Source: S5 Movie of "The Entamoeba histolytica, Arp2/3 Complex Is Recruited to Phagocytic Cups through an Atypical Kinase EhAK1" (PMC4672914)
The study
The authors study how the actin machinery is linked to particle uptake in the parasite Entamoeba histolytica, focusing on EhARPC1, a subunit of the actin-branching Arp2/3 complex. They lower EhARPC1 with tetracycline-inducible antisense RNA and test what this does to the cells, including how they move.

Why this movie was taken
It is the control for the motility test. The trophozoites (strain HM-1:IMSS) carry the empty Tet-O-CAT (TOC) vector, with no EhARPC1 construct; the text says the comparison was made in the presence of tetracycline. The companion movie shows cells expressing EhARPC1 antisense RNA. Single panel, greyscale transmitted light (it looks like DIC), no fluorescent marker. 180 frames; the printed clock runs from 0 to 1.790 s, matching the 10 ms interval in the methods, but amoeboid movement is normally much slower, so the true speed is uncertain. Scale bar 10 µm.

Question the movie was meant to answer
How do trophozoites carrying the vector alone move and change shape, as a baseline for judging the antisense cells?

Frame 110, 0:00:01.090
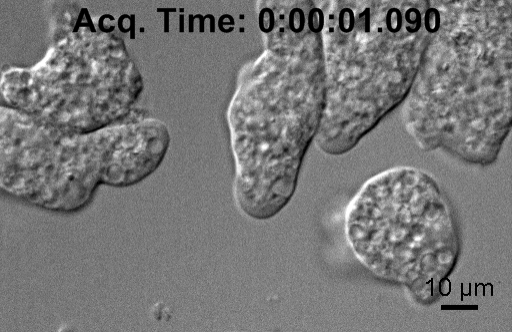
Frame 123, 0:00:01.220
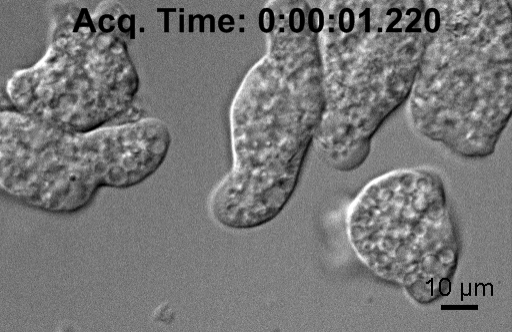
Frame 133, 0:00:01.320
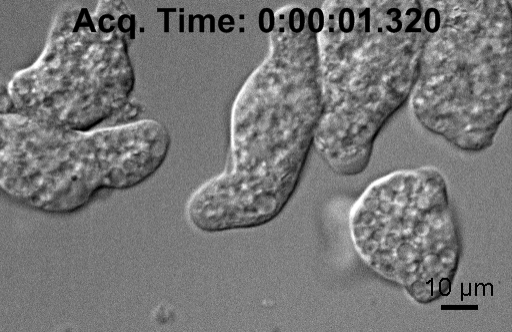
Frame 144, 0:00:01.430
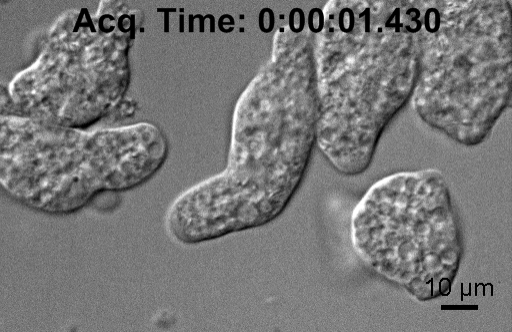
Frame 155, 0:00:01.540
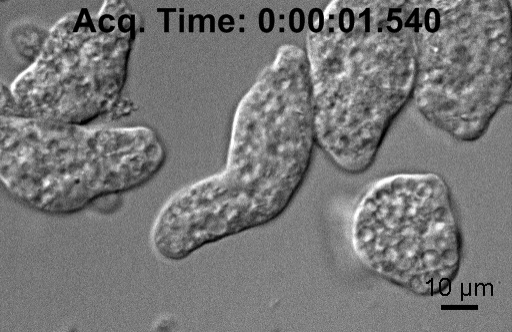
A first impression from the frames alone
A clear bleb stays closed to granules long after it stops growing, then fills without moving the front. Frames: a hyaline dome inflates by about frame 123. Granules stay behind a curved boundary until about frame 139. They then spread through the dome by about frames 144-149 while the tip barely advances. Other blebs here, such as the left cluster's dome at frames 77-87 and the upper cell's caps, fill sooner and go on lengthening. Inflation, filling and extension are therefore three separable steps. Known from other work: a detached old cortex can remain under a bleb while a new one forms. Inference: the old cortex acts as a sieve with its own lifetime, and the new cortex may already be load-bearing when the sieve opens, so filling adds no length. Whether gate lifetime depends on Arp2/3 is a testable question for the antisense cells.

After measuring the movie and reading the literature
Clear bleb cap outlasts the bleb's growth
At the tip of one amoeba a thin clear cap stays almost free of granules for about 15-25 frames after the bleb stops growing, then fills partly and indistinctly and is lost mainly as the tip is pulled back; this was seen in 1 of 6 blebs followed.

What is missing comes first. No actin or membrane marker and no focal stack exist for this movie, so whether an old cortex acts as a sieve cannot be tested. The texture measure I relied on also failed its controls: it stays low in a bleb plainly full of granules and rises in one with none visible. The timing of filling therefore rests on looking at the frames and on kymographs.

An amoeba that moves by blebs lifts its membrane off the cortex, fills the gap with clear fluid, then usually lets granular cytoplasm in. Here one tip bleb jumps out at frames 107-108, advances, makes a second step at 122-126, and then stands still until about 150. A crescent about 12 pixels deep, some 3.3 µm, is clear at 128-138, with a line parallel to the front inside it. That part of the observation holds. But granules were already entering the first dome as it grew, and at 144-149 a clear rim remains although the boundary has softened. The front retracts from about 150, and a side bleb overlaps from about 158. So partial entry under a still front is possible; complete filling of a stationary dome is not shown. A local focus or height change is not excluded.

Of six blebs followed, four admit granules while still advancing, one is the target, and one beneath the left cell stops at about 141 and shows no granules through 180. Entry and growth are therefore uncoupled in two of six, which narrows the first reader's three-step scheme to a suggestion. Lack of forward flow, actin-rich ectoplasm and a persisting old cortex all fit.

No comparable dome appeared in sampled frames of S4, so antisense cells offer no test. S1 shows vacuole-free GFP-EhARPC1-bright caps, timing unmeasured.

The source paper cites these movies only for motility, and Fig 2, Fig 6 and S3 Fig show no bleb filling. The nearest paper I opened, PMC5051935, shows in Dictyostelium an old actin scar that outlasts bleb expansion and vanishes in seconds. What is left is uneven granule-entry timing among six E. histolytica blebs; Maugis 2010, the likeliest earlier description, was not opened. Printed times are doubtful, so frames are used. Verdict: a real stalled bleb of a known kind, with the filling step only partly supported.

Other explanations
Not mutually exclusive; each figure is the chance that it contributes.
1. No gate: once growth stops nothing carries granules forward; the cap goes by slow mixing and retraction (about 45%). For: the inner boundary hardly moves while the front retracts. Against: a distinct line at 126-136.
2. Actin-rich ectoplasm fills the cap (about 30%). For: bright vacuole-free GFP-EhARPC1 caps in S1; F-actin-rich, organelle-free hyaline zones in coronin-null Dictyostelium (PMC13064307). Against: any cytosolic GFP would look brighter where vacuoles are absent; no actin label here.
3. Optical: focus or cap height change makes granules appear (about 25%). For: proxy falls in the travelling cell, edge changes after about 140. Against: clean cap at 128-138 beside sharp granules.
4. Side-bleb overlap accounts for texture after about 158 (likely); it cannot explain 140-152.
5. First reader's version: a gate opens under a stationary front and fills the dome (about 15%). For: a small texture rise and softened boundary at 139-150 while the front is still. Against: a clear rim remains at 144-149.

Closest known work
Nearest opened: PMC5051935 (passages). Confined Dictyostelium blebs leave an F-actin scar at the old cortex position that disappears in a few seconds while new cortex builds under the bleb membrane. Same: old boundary outlasts expansion, new cortex is separate. Differs: actin-labelled, other species, granule entry not described in the passages read. Left as new: only the uneven granule-entry timing among six E. histolytica blebs, without a marker.
PMC12699424 (only abstract and significance text available): assembly of new and disassembly of old cortex as separate modulators of bleb size.
PMC13064307 (passages): organelle-free, F-actin-rich hyaline fronts; scars at bleb borders.
PMC9337749 (passages) and PMC10217974 (passages): cite Maugis 2010 on E. histolytica blebbing and pressure equilibration; PMC9337749 lists Bharadwaj 2017 on EhRho1. Neither cited paper was opened, and granule entry may be described there.
PMC7028084 (search result only): partial Arp2/3 loss triggers blebbing in T cells.

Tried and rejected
Front-referenced texture as a test of filling: failed its positive and negative controls, so it is kept only as a description. Polar texture: dominated by membrane tilt. Fixed-box texture: mixes in the retracting membrane. Per-column granule boundary: noisy after 146 and at its 6 px floor during growth. Automatic count of newly covered area: main 149 patches, 68,623 px; S4 75 patches, 10,492 px. It fits lower motility in S4, but it is summed over overlapping windows, not normalised for cell number, and many S4 patches sit at frames 41-56 around a visible focus jump, so it is not used as a bleb count. Drift and repeated frames rejected.

